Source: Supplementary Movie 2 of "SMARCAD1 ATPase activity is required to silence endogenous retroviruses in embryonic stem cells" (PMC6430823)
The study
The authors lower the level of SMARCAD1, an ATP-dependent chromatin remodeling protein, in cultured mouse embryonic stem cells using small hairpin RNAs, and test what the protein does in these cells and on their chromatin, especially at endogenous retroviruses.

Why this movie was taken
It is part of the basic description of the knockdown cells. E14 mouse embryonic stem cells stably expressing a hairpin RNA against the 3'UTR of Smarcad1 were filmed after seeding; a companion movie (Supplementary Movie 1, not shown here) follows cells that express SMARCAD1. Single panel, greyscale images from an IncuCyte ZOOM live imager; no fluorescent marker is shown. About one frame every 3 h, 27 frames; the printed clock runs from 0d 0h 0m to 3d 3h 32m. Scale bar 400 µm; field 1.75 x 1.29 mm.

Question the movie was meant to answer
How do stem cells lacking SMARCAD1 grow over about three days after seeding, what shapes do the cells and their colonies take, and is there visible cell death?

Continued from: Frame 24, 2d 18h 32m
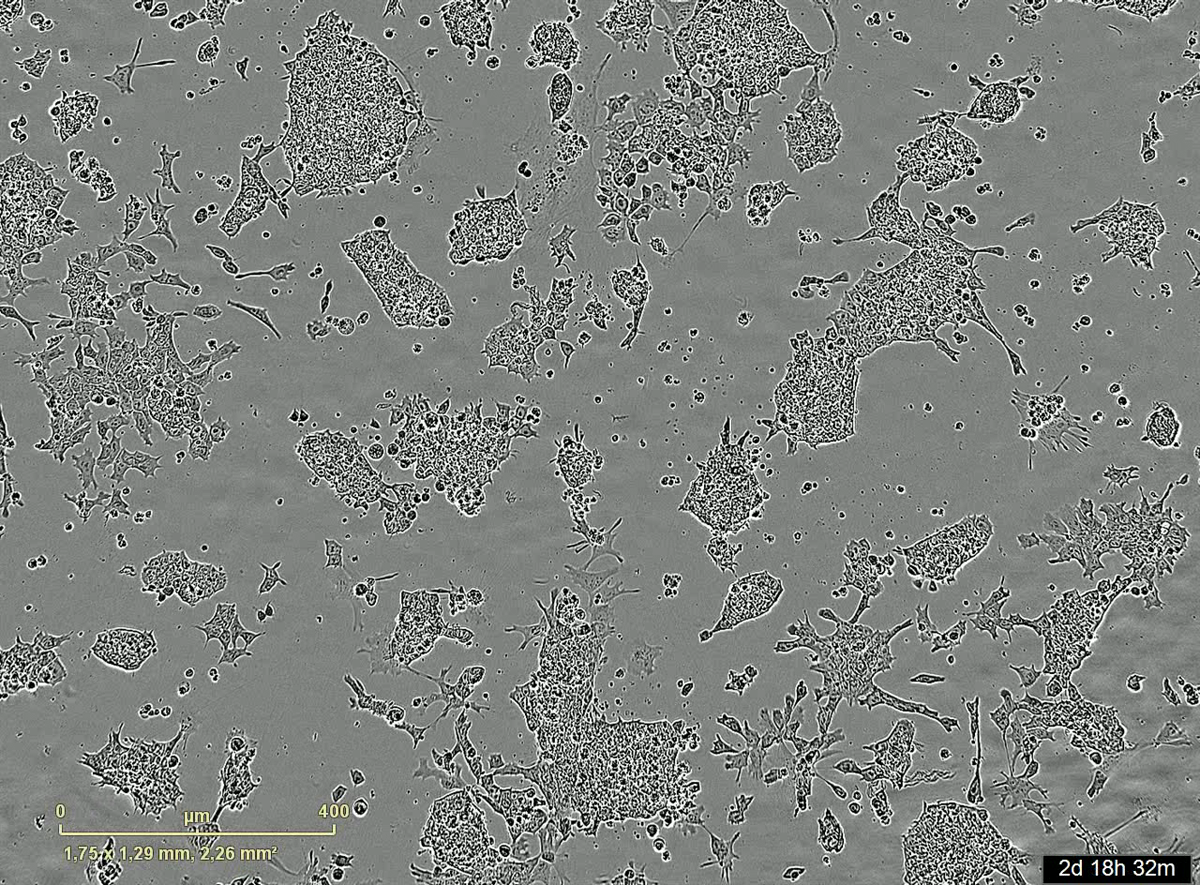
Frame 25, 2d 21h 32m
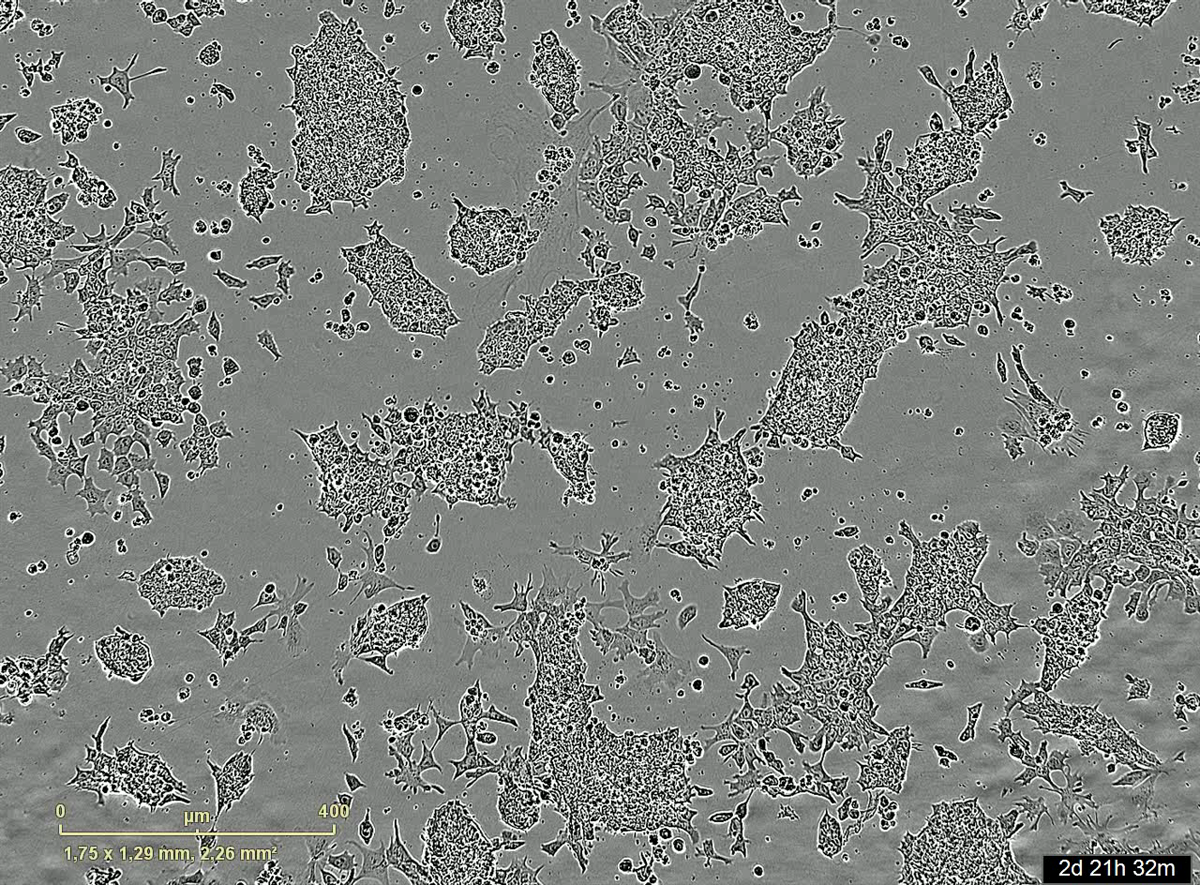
Fusion and expansion dominate this interval, as compact colonies respread and turn contacts into wider junctions. The cells now cover about 38% of the field against 33% three hours ago. That gain of roughly a sixth is close to what doubling every 12 to 15 h would add, so division may contribute, though flattening could supply it too. Right of centre, the chain now runs almost unbroken for about 600 µm, and the tight ball at its upper end has opened and joined. The oval colony below, which had just pulled free, sent out points and fused with the branched group. The narrowed mid-field sheet widened from about 120 to 155 µm, apparently taking back its pinched-off lobe, and the two colonies to its left now meet broadly. Protrusion and integrin grip probably bring edges together before cadherins join them.

The tall upper-left colony instead narrowed by roughly a tenth while lengthening slightly, so its earlier widening was weaker evidence for division than I suggested.

Along the tall lower-centre colony's tip, rounded cells gave way to thin, fan-like ones. Nearby, a granular clump in a faint halo may be a dying cell, but no widespread death is visible.

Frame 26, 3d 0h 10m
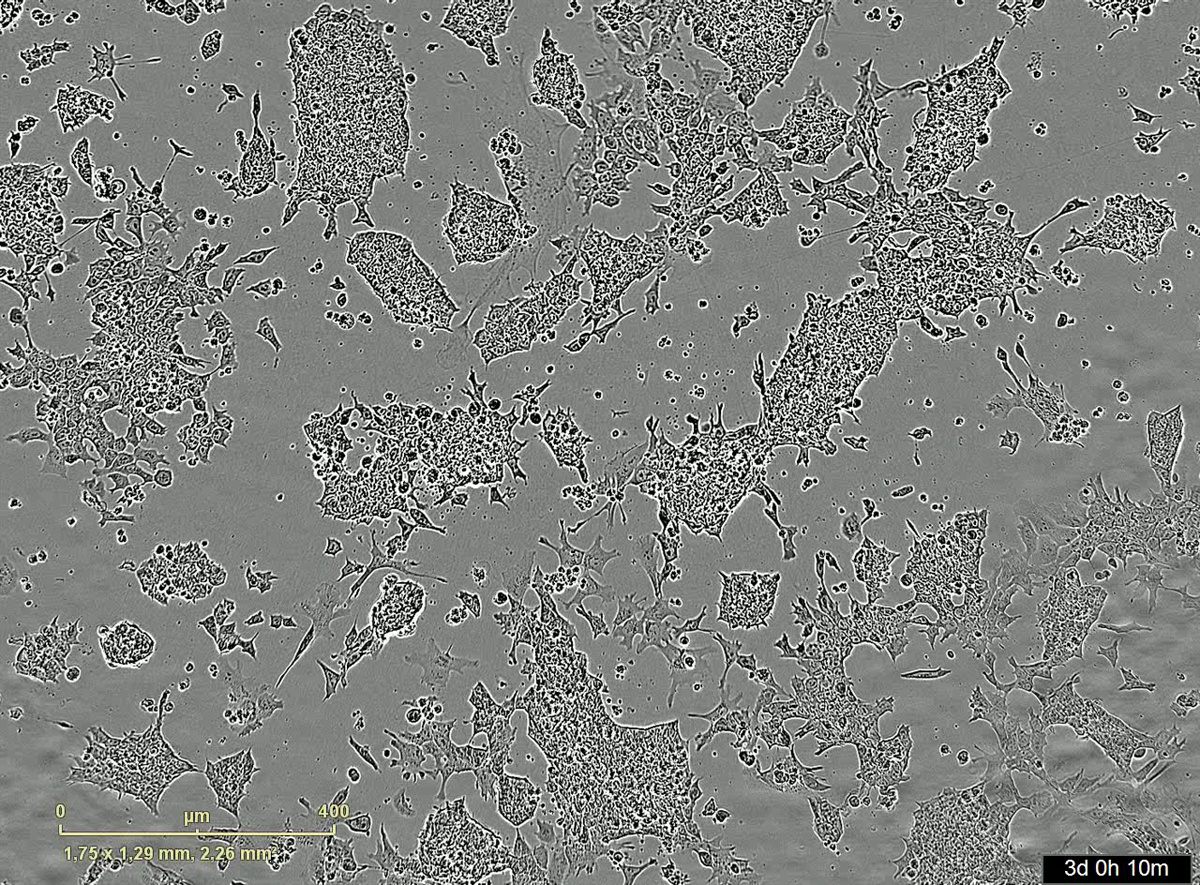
The colonies are consolidating and still expanding: bridges broaden into shared sheets while the cells' footprint rises by about a tenth, to some 42% of the field. The mid-field triangular sheet widened from about 155 to 185 µm but shortened from about 225 to 175 µm as it joined the lower end of the long chain, so it mainly remodelled rather than grew. To its left, the two colonies merged more fully, trapping a small cell-free gap that shows the fusion is recent.

The tall lower-centre colony pulled its upper right shoulder into a smooth, concave rim, which suggests tension along a shared actomyosin edge between adhesion points. On its left, star-shaped cells flattened into a loose network bridged to it. Nearer the right edge, a small boxy colony stretched and reached the polygonal sheet below.

Near the tall colony's tip, round bodies cluster among star-shaped cells; they could be lifted, dividing or dying. The haloed granular clump persists, which favours a dead or dying cell, but no widespread death is visible.

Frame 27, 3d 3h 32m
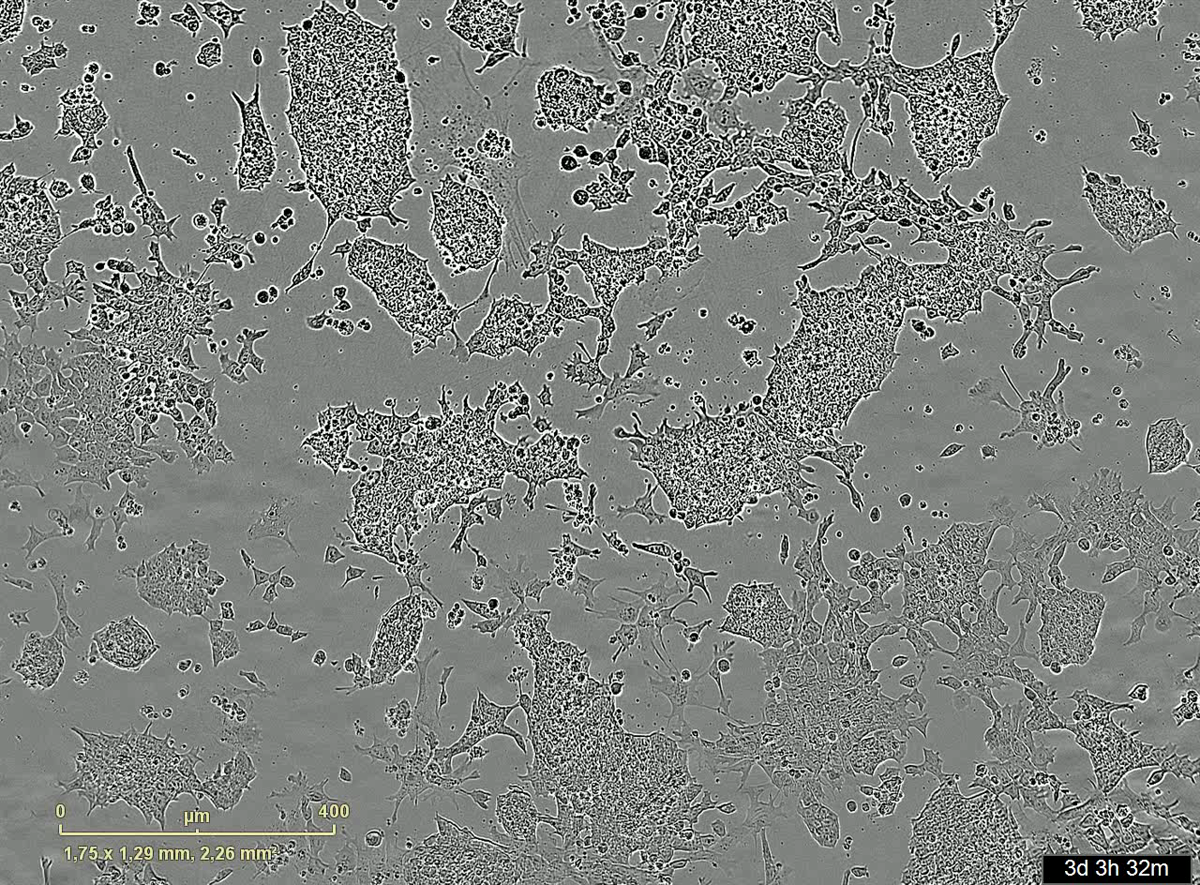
The colonies end as they have lived, exchanging partners: broad junctions deepen while narrow ones let go. The mid-field triangular sheet and the lower block of the long chain now form one mass. In contrast, the chain's uppermost colony released the middle unit, rounded its lower end and kept links to the upper-centre colonies. The boxy colony near the right edge also withdrew from the sheet below. To the left of mid-field, the merged pair took in a neighbouring oval colony, but its trapped gap now opens outward, so that seam was weaker than I judged.

The branched group filled in and broadened into a sheet of polygonal cells, probably through integrin-based spreading, although softer contrast in this part of the field exaggerates its thinness. The tall lower-centre colony kept a shorter stretch of its smooth concave rim, consistent with tension still held there.

In the upper centre, several polygonal cells gave way to large round ones, perhaps dividing or losing grip. Over three days these knockdown cells grew from about 6 to 44% of the field, with only local suspected death. The control movie ends at about 26%, mostly in separate round, smooth domes. The sprawling, jagged sheets and thin networks seen here therefore go with the SMARCAD1 hairpin, though one field of each cannot prove the cause.

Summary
Stem cells grip the substrate through integrins, join through cadherins and multiply into colonies whose shape balances actin protrusion, actomyosin contraction and adhesion. These molecules are inferred; the label-free movie shows only their likely effects. At 0d 0h most knockdown cells were single, paired or in small ragged clumps. By 9.5 h many had spread and gathered, nearly doubling their footprint, too fast for division alone. Over the rest of the first two days the footprint grew slowly, from about 11 to 18% of the field, while colonies fused, split, rounded and reopened within 3 h intervals. Narrow bridges often thinned or broke; broad junctions usually held. Some colonies rounded into domes, but several reopened by 2d 3h. In the third day the footprint more than doubled as fusion built larger masses: a chain near 500 µm long formed by 2d 12h, thinned almost to breaking at 2d 15h, and broadened again from 2d 18h. By 3d 3h large dense sheets, spiky colonies and thin flat networks covered about 44% of the field, against about 6% at the start.

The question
The movie, set beside the control, answers most of the question. The knockdown cells survive and expand about sevenfold in covered area; the control rises from about 5 to 26%. Area is not cell number, because control colonies are domed and hide cells beneath their upper layers, so division rates cannot be compared. Shape differs clearly. Early control cells are also spindle-shaped or angular, but by 2d 0h most have formed separate, round, smooth domes, while knockdown colonies stay flatter, jagged, elongated and interlinked through 3d 3h. No widespread death appears in the knockdown field. Round cells, debris, blister-like forms and the haloed clump at 2d 21h to 3d 0h suggest local death, unproven without a viability marker. Knockdown is not complete loss, and one field of each condition, without rescue, shows an association rather than a cause.

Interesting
First, knockdown colonies repeatedly join, separate and reopen, whereas control colonies settle into domes. In other work, mouse stem cells change from round to spread as membrane tension falls on leaving naive pluripotency (PMC7875115), so lowered tension, weakened cohesion or stronger substrate grip could each explain the flattened form. I am confident of the difference between these two fields, not its cause. Film rescued cells (hairpin-resistant Smarcad1) with labelled E-cadherin and myosin, and measure membrane tension.

Second, thin, flat cells become prominent between colonies late, especially toward the lower right at 3d 3h, where softer contrast exaggerates their thinness; the control field has few. They may be differentiating, although spreading alone is weak evidence. Confidence is moderate for the increase, low for differentiation. Stain for Nanog, Otx2 and lineage markers, and trace the cells with more frequent imaging.

Third, some round cells persisted for at least 12 h while neighbours spread, whereas other rounded cells re-spread (2d 6h to 2d 12h). At 21.5 h and 2d 0h about 45 lone round cells remained in the knockdown field, roughly twice the control's number. Rounding may cover arrest, death and reversible detachment, and failed attachment could leave more such cells after knockdown. I am confident that fates differ, unsure of proportions. Combine a caspase-3/7 reporter, a membrane-impermeant dye and a FUCCI cell-cycle reporter in several fields.

